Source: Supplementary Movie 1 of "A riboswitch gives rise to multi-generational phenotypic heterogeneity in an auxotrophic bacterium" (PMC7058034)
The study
L. lactis MG1363 cannot make methionine and must import it, through a high-affinity transporter encoded by the met operon or a low-affinity permease, BcaP. The authors study how expression of the high-affinity transporter depends on the methionine supply and how it is regulated.

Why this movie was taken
It is part of the basic single-cell description of the reporter strain, L. lactis Pmet-gfp, in which the met promoter drives GFP from a silent chromosomal site. Washed cells were spotted on a thin layer of chemically defined medium with agarose, containing the standard 0.27 mM methionine, and filmed at 30 °C. Single panel: GFP (green, reports met promoter activity) overlaid on phase contrast (grey; cell bodies look dark where there is little GFP). The methods give one image every 10 min for 20 h; this file has 77 frames, so its exact interval and span are unsure. No clock or scale bar is visible in the frames supplied.

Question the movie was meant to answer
How active is the met promoter in individual cells at this methionine level, and what happens to that activity as the cells grow and divide?

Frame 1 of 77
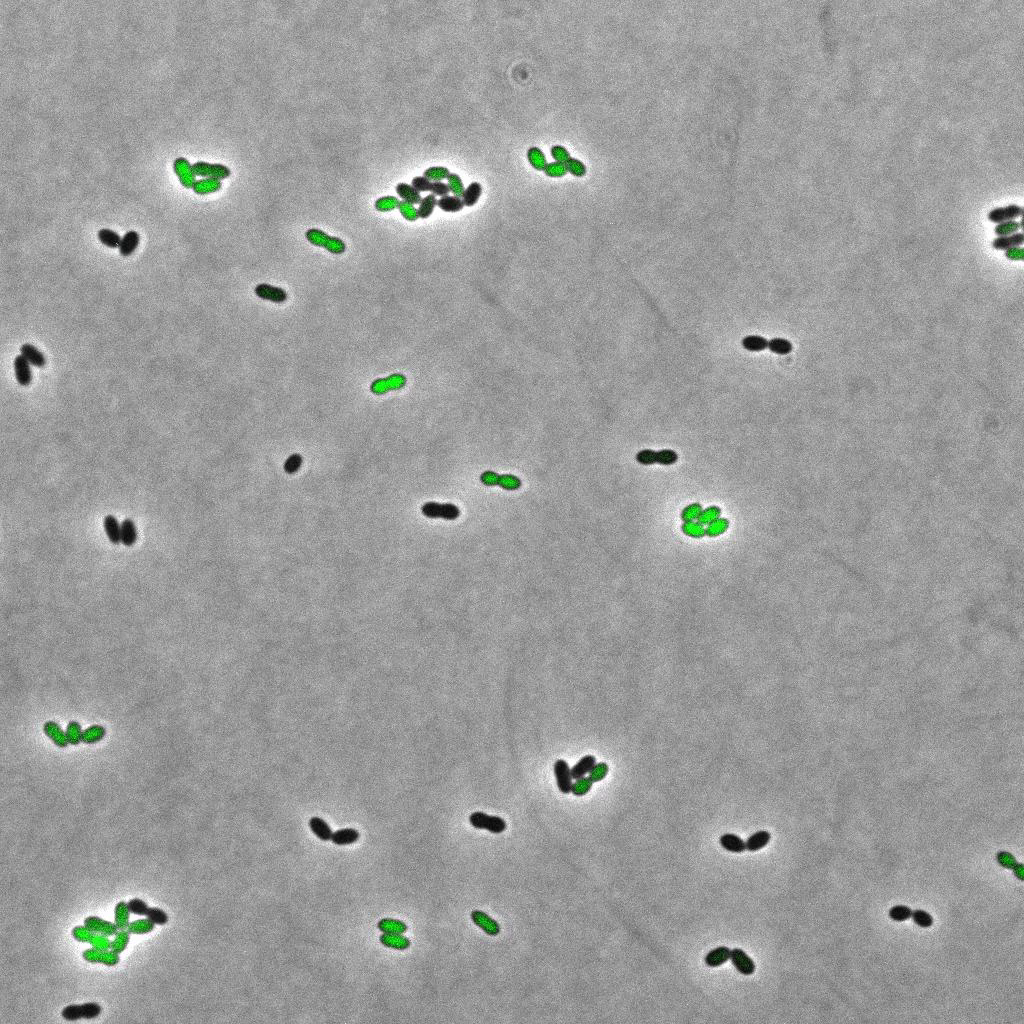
Each ovoid Lactococcus lactis cell must import all its methionine, because it cannot make the amino acid. It can use the low-affinity permease BcaP or the high-affinity transporter encoded by the met operon. In this strain the met promoter also drives GFP from a separate, silent locus, so GFP reports promoter activity without measuring uptake itself. The movie asks whether cells growing on 0.27 mM methionine keep, lose or switch on that activity as they divide.

The population is already heterogeneous. Some cells carry abundant GFP, many show none detectable, and a few are dim, so the split is not strictly all-or-none. Most cells sit in pairs, several with a constricted middle, as expected for cocci that divide at midcell and separate late. Partners within a pair usually match, which suggests a state, or at least a GFP pool, shared through recent descent. Yet four clusters, one small and three larger, already mix GFP-positive and GFP-negative cells, and some hold dim cells too. Neighbours in the same local medium can therefore differ, although the groups may have met by chance during spotting.

Because GFP is typically stable, this first signal probably reflects expression before spotting. Growth should tell current synthesis from leftovers: without new synthesis, division would dilute GFP.

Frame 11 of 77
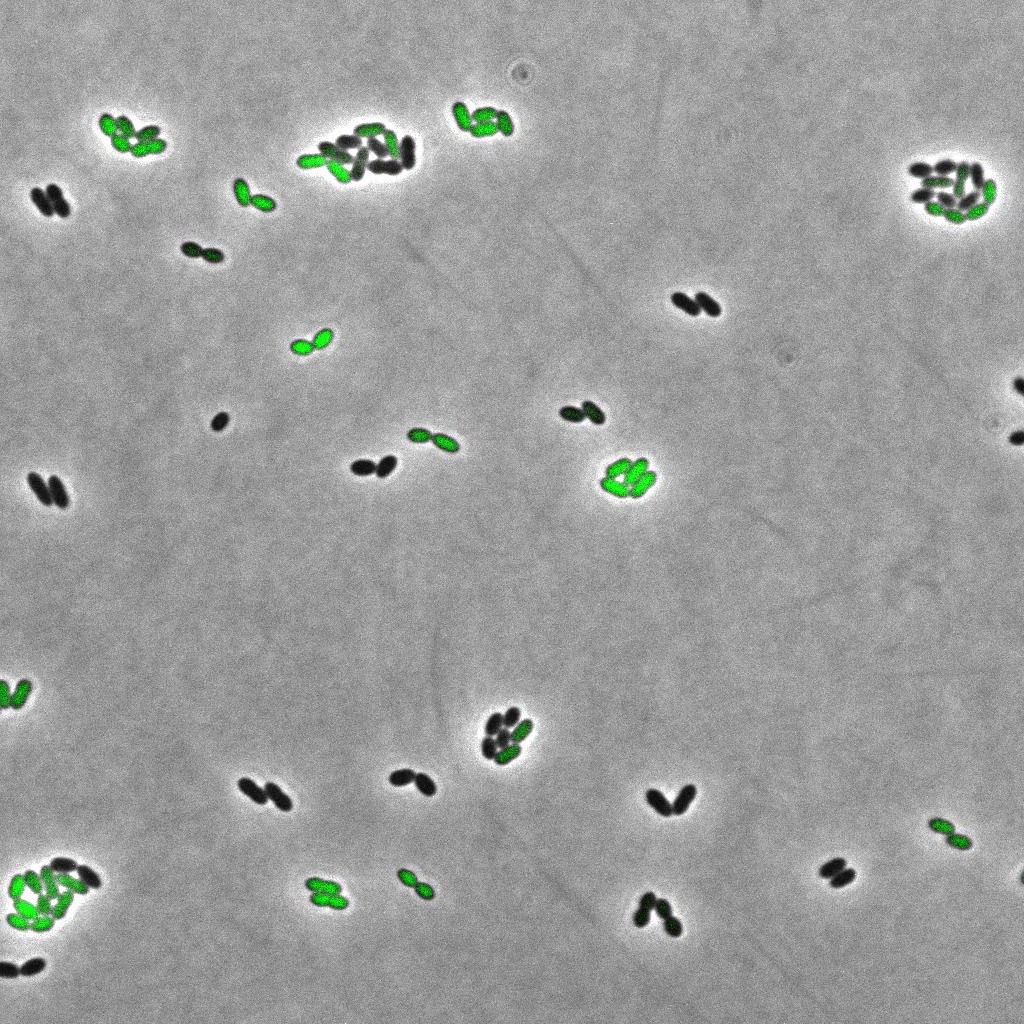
The cells have resumed growth, and both expression states persist through the first divisions. Across the field, cells elongate and constrict at midcell, and joined pairs swing into bent or side-by-side arrangements as their daughters come apart, still touching at one pole. Growth is uneven. In the small mixed group, the two GFP-negative cells have divided while their GFP-positive neighbours have mainly elongated, whereas one isolated negative cell has not grown at all while most families have gained about 30% in area, perhaps because it is lagging or damaged.

No tracked cell clearly switches: negative cells give negative daughters, and bright pairs pass similar GFP to both halves. Sharing of the cytoplasm at division explains that match, so it does not yet prove that promoter activity is inherited. Nor do all expressers behave alike. The positive cells of the small mixed group dim by about 17% as they enlarge by about 19%, which is what leftover GFP would do without new synthesis. Two lone positive families instead hold or slightly raise their signal, so they are probably still making GFP. The brightest cells show little change, although near-saturated signal could hide a loss.

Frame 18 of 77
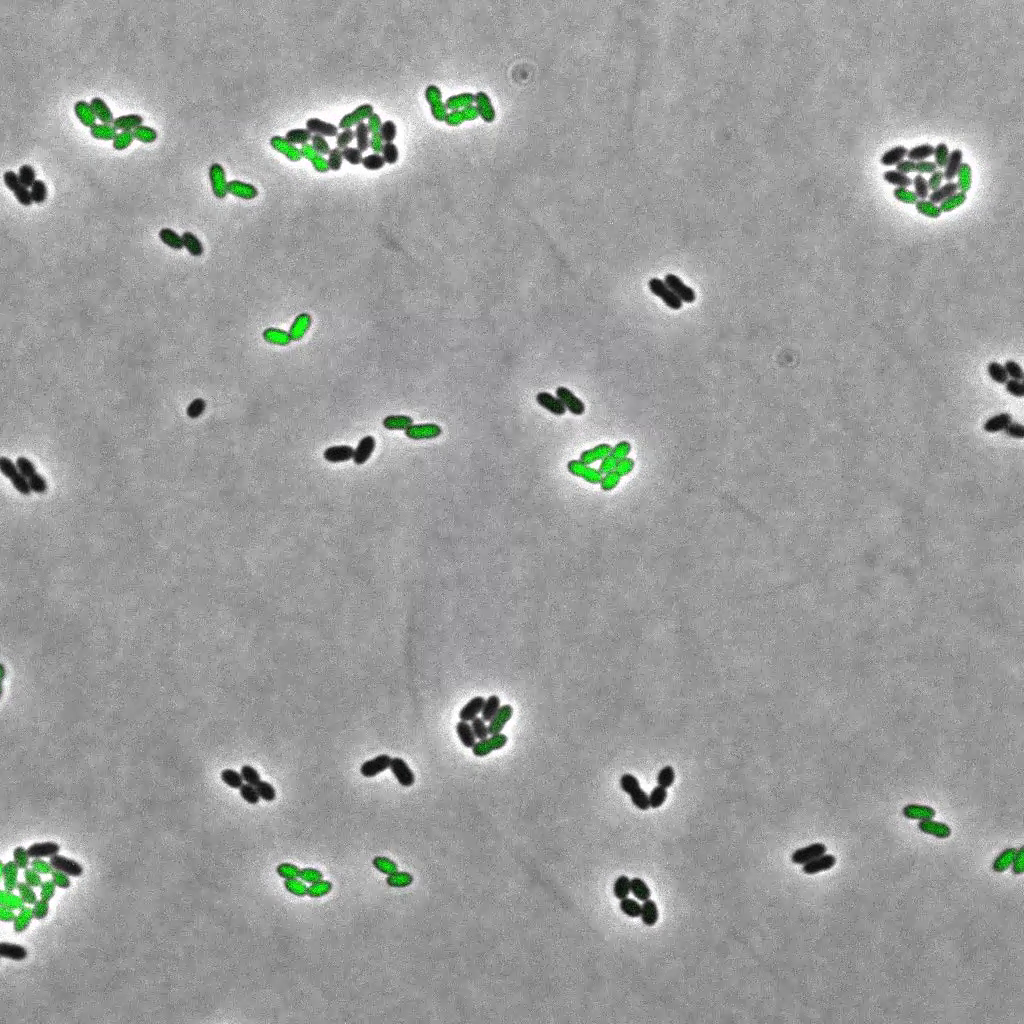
The two expression states continue through further growth, with no clear switch in any cell I can follow. Several GFP-negative pairs have become groups of four whose daughters lie side by side, and none has visibly gained promoter activity. In the brightest microcolony, cells constrict and add daughters that all carry strong GFP. The lone GFP-positive pairs mostly elongate and pivot or slide alongside each other without completing a division.

Their GFP now shows that expressers differ in current synthesis. One lone pair brightens as its volume rises, so it is clearly making GFP. The moderately fluorescent pair beside the negative pair dims by about a tenth while enlarging by about a fifth, so its synthesis lags behind growth. In the small mixed group, the positive cells dim about as fast as they enlarge, as expected if they are mainly sharing out old, stable GFP.

Some negative pairs have also not divided, so cell-cycle stage could explain the apparent lead of the others; a growth cost of the active state is only a possibility. In the mixed groups, positive and negative cells still touch without converging, so shared surroundings alone do not set the state. The small, isolated negative cell still has not grown, which makes damage or dormancy more likely.

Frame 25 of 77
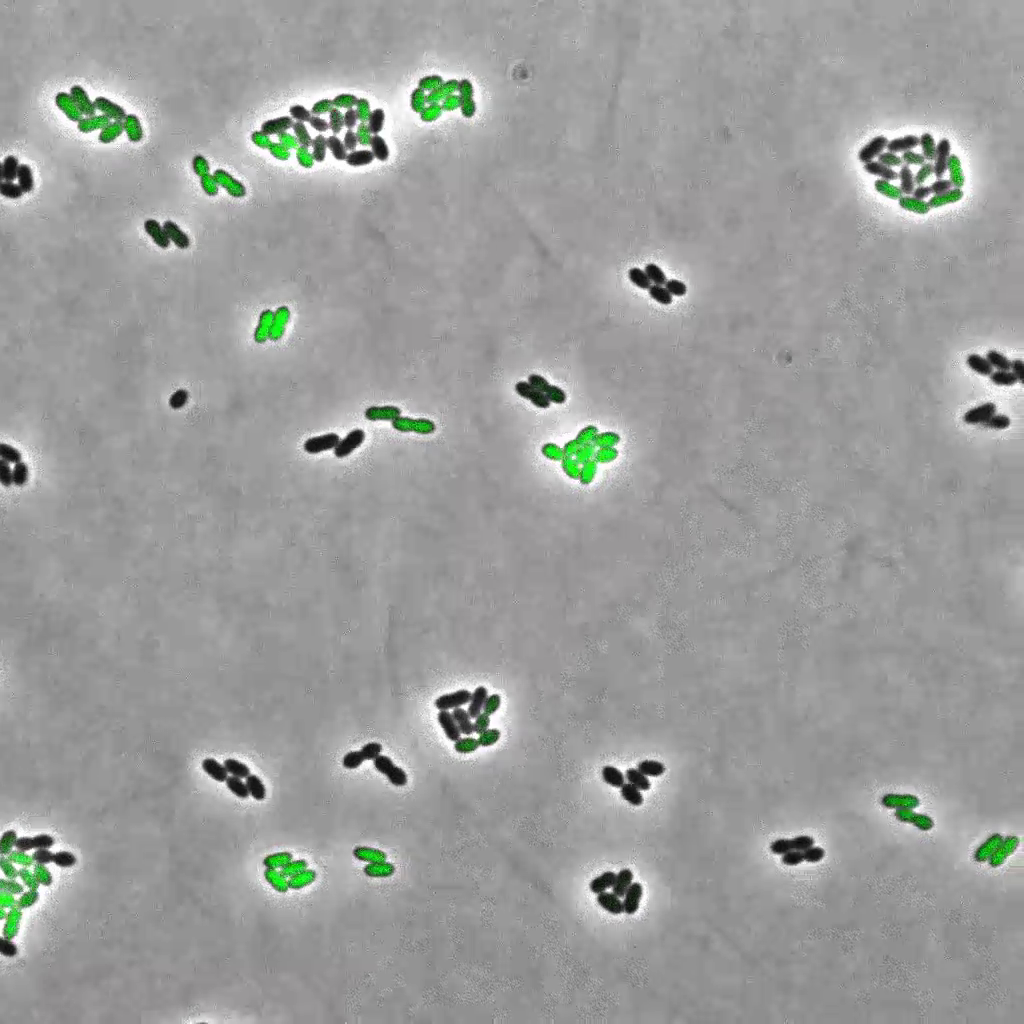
Both expression states pass through another round of division, and no cell I can follow clearly switches. The most informative event is in the small mixed group. Its two GFP-positive cells, which had lagged behind, have constricted and now form two daughter pairs with similar GFP in each half. Their GFP-negative neighbours mainly elongated over the same time. This weakens the idea that the active state slows growth and favours differences in cell-cycle stage.

Low expression also looks heritable over this span. The weakly fluorescent pair beside the brightest microcolony has become a group of four, all still dim, despite bright cells close by. Local methionine therefore probably does not set the level on its own.

Some daughters swing from end-to-end to side-by-side abruptly, as the bright V-shaped pair did, probably because the last wall link between them gives way under growth stress.

Promoter output still differs between families. The lone positive pair beside the positive group of four brightens by nearly a fifth, and that group brightens too, so both make GFP faster than growth dilutes it. The moderate pair roughly holds its level. The positives of the small mixed group have lost about a third of their brightness since the start while growing about 1.7-fold, so most of their GFP is probably inherited. The small isolated cell still does not grow.

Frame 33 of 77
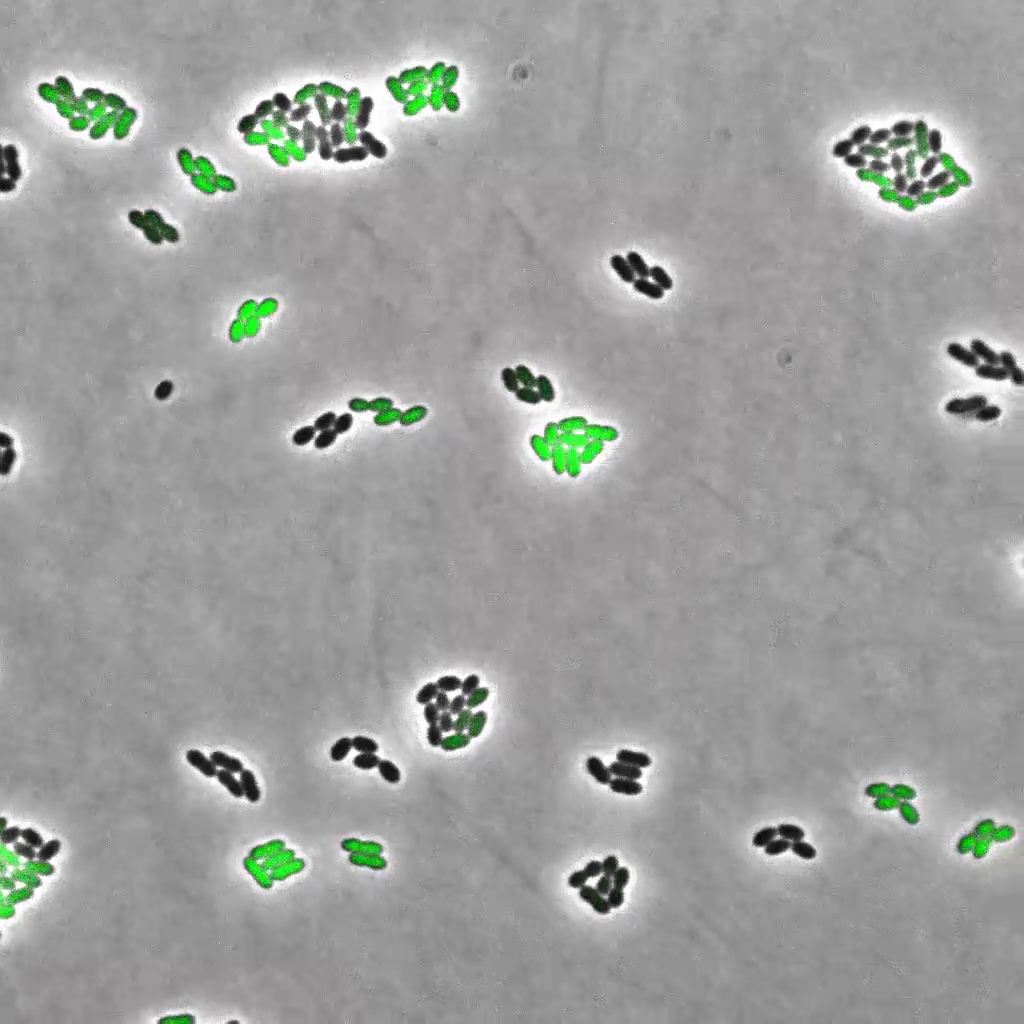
Both expression states now pass through a full division in many of the small groups. Several lone GFP-positive pairs that had so far only elongated have split at midcell into groups of four, and every daughter carries GFP. The moderately fluorescent pair beside the negative pair is the most useful: its signal is not saturated, so a loss should show, yet its four daughters look about as bright as their parents. Old GFP alone should be thinning as volume rises by about a quarter, so this strengthens the case for continued met promoter activity, without measuring its rate.

The touching negative pair has also become four, still without detectable GFP. Two dim groups brighten slightly as they grow, which points to weak but continuing synthesis, while another dim group stays close to the limit of detection. In the same small mixed group as before, negative cells have now divided while the positive ones mainly elongate, reversing the earlier order and supporting cell-cycle timing over a growth cost. Those positives have also stopped dimming over this interval. I see no clear switch, although glow from neighbours obscures weak expression inside the packed mixed colonies. The isolated cell remains non-growing.

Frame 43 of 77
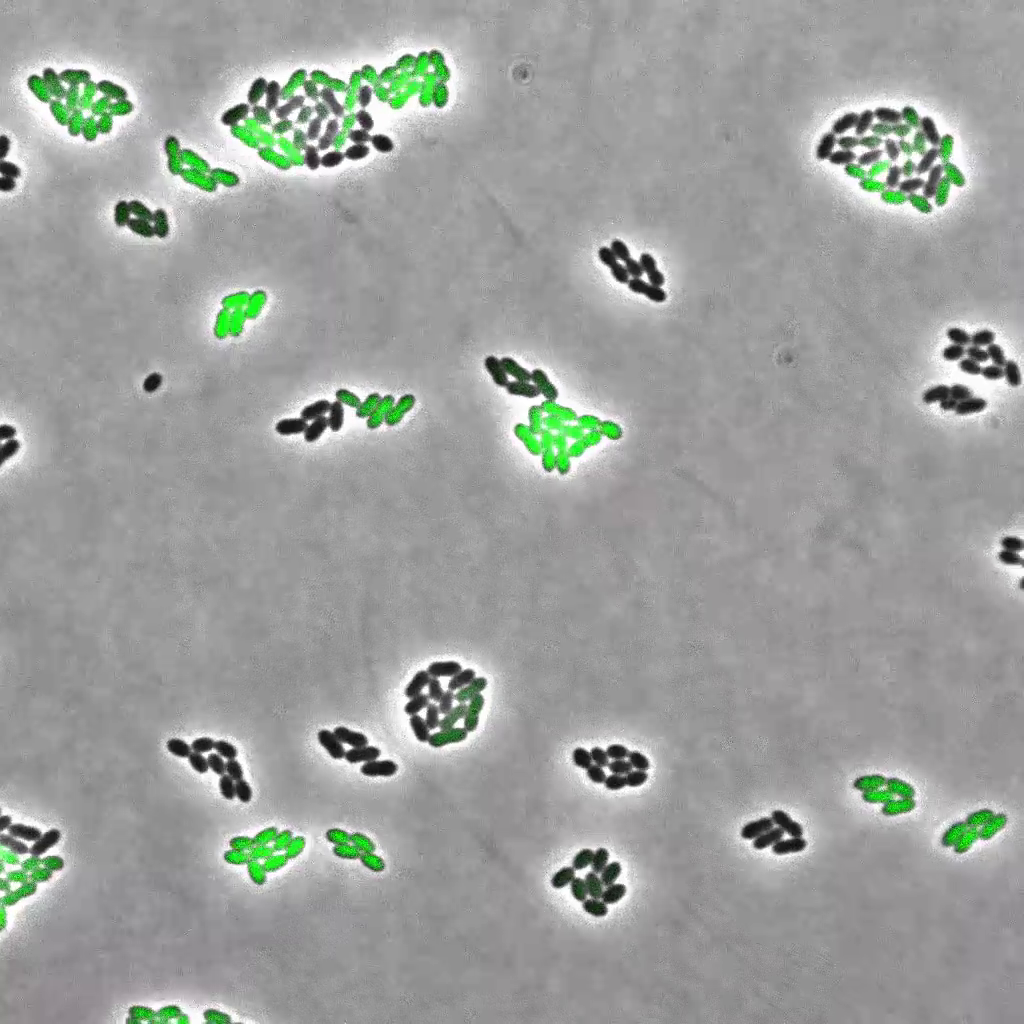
Promoter state keeps following descent, even as growth pushes separate families into contact. The brightest microcolony now touches its dim neighbours, and a strongly fluorescent colony has met the large mixed one, yet negative cells beside bright ones stay without detectable GFP. In the small rounded mixed colony, the positive cells form a continuous arc along one side, a sector expected when daughters remain beside their siblings. These cells dim a little further as they enlarge, though less than by dilution alone.

Several negative groups have gone from about four cells to eight or so, while some others, negative and positive, have mainly elongated, so neither state shows a consistent growth lead.

Other expressers are now raising their output. The moderate family beside the negative one brightens by about a quarter while also enlarging by about a quarter, which dilution of old GFP cannot produce. The low expressers are also informative: of two dim groups away from bright colonies, one is slightly brighter and the other, which had faded almost out of detection, is about twice as bright. These cells therefore have weak but increasing promoter activity. Slow GFP maturation or a change in display scaling could contribute, although the negative cells remain dark. I see no jump from negative to strong expression, and the isolated cell still has not grown or divided.

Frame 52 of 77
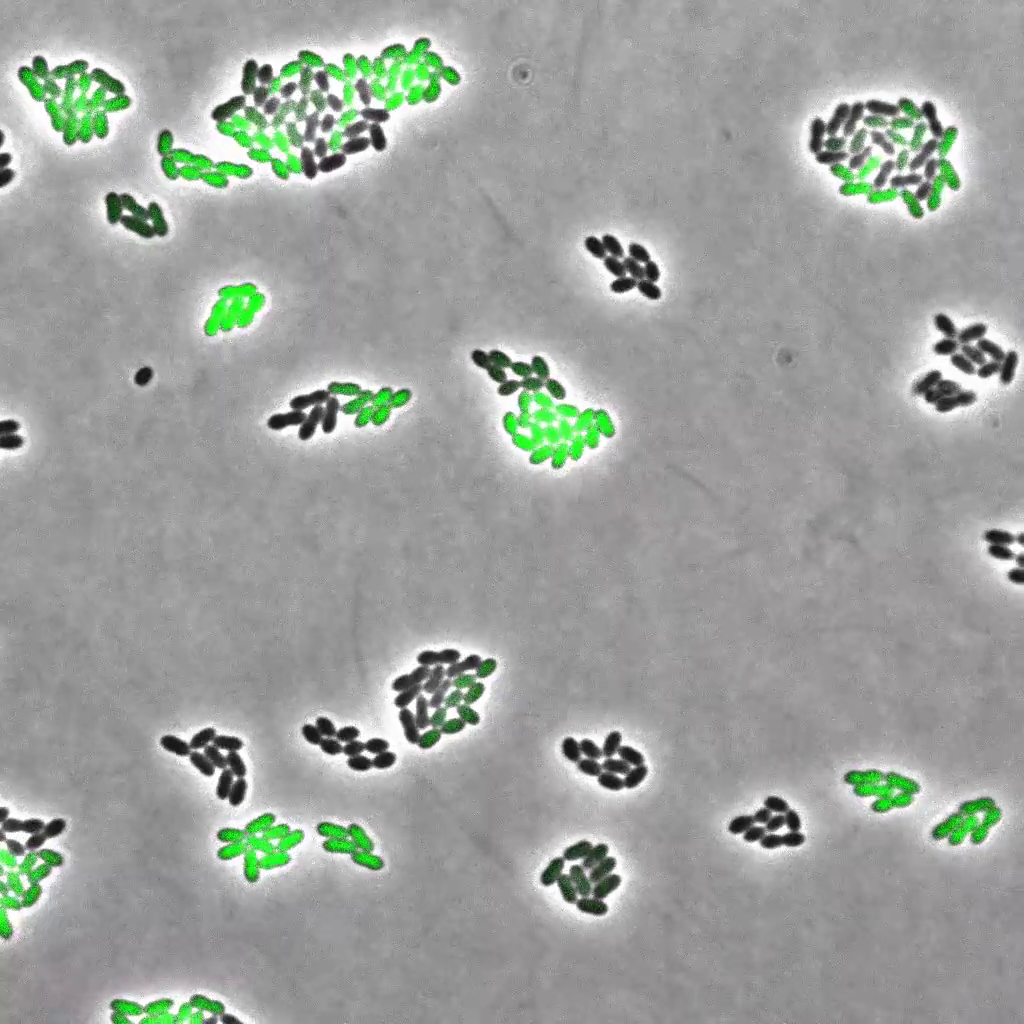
Promoter state still follows descent through a further, partial round of division, and the case against leftover GFP is now stronger. The moderately fluorescent family touching a negative one has gone from a pair at the start to about eight cells. Its area has grown about threefold, which should have cut stable, inherited GFP to about a third. Instead the cells are roughly a quarter brighter than their founders, so the promoter is active and its output outpaces growth.

In the formerly round mixed colony, the positive cells along one side have constricted and split into shorter daughters, all still expressing, while the adjoining negative cells stay dark. This family had been dimming as it grew, and its signal now turns upward, so expression within a lineage can rise without any change of neighbours. Growth there pushes the edge outward and breaks the round outline.

Several all-negative families have also split, so division favours neither state. The dim family has divided against the brightest microcolony and brightened, yet remains far below its level. The dim families away from bright cells brighten too, so contact is not needed. Expression level therefore seems set within lineages. I see no convincing switch in a negative cell, and the isolated cell remains undivided.

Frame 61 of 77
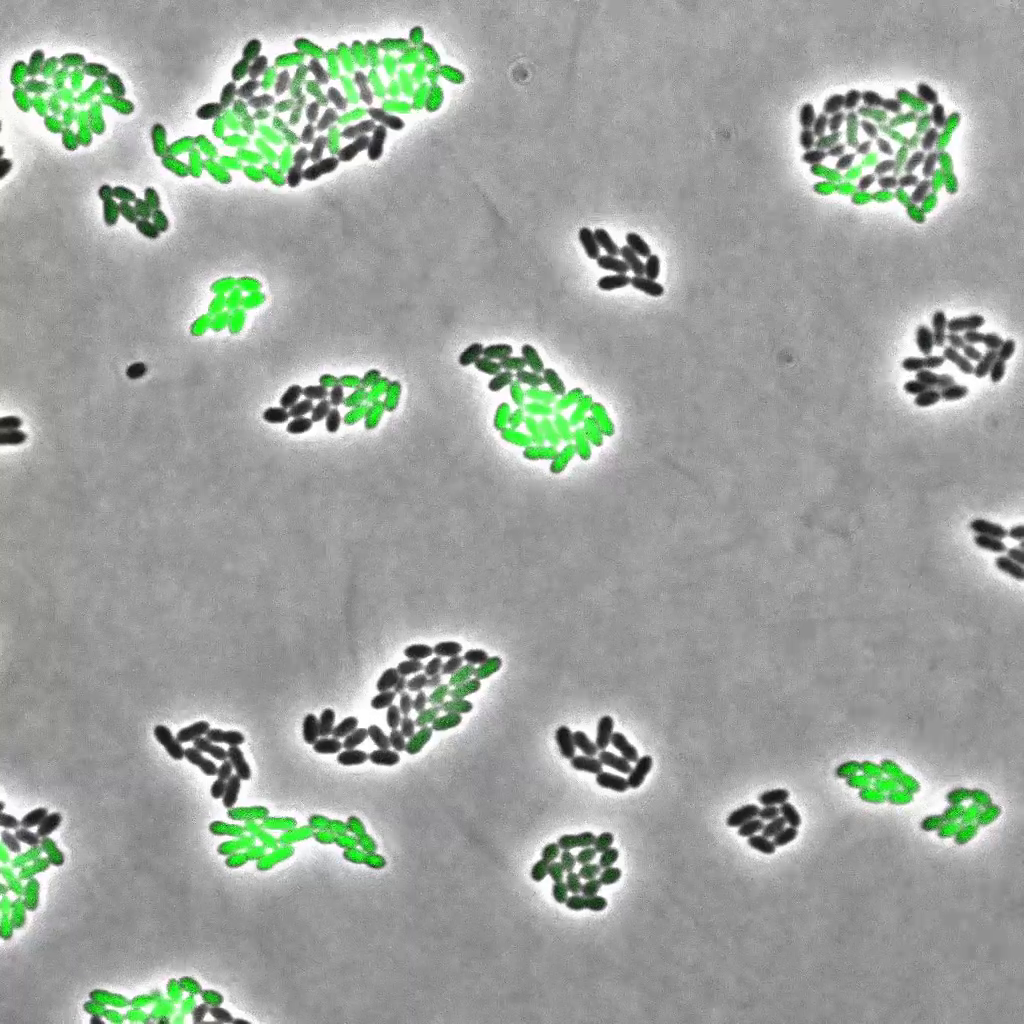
Growth is now building mixed colonies by collision rather than by switching. As their cells elongate and divide, an all-negative family comes to touch the small mixed colony, a bright family fuses with the large one, and two neighbouring bright families join. Yet I see no convincing switch at these borders, and negative cells stay dark. This shows how positive and negative lineages can share a colony without either changing state, consistent with the early guess that mixed groups met by chance.

In the small mixed colony, the positive cells slide into a straighter, aligned band along their edge, probably because growth pressure packs rod-like cells parallel. Their signal rises by about a fifth, continuing the recent upturn.

The isolated dim family shows the clearest rise: it has divided from about ten cells to roughly sixteen, and its weak GFP increases by about half, so synthesis exceeds dilution. The dim family near the large colony also brightens, before touching any bright cells. Promoter output is therefore increasing inside lineages that already express, perhaps because methionine is being used up, though nothing here reports methionine. Several negative families have mainly elongated, while the one beside the moderate expressers has divided, still without GFP. The isolated cell remains undivided.

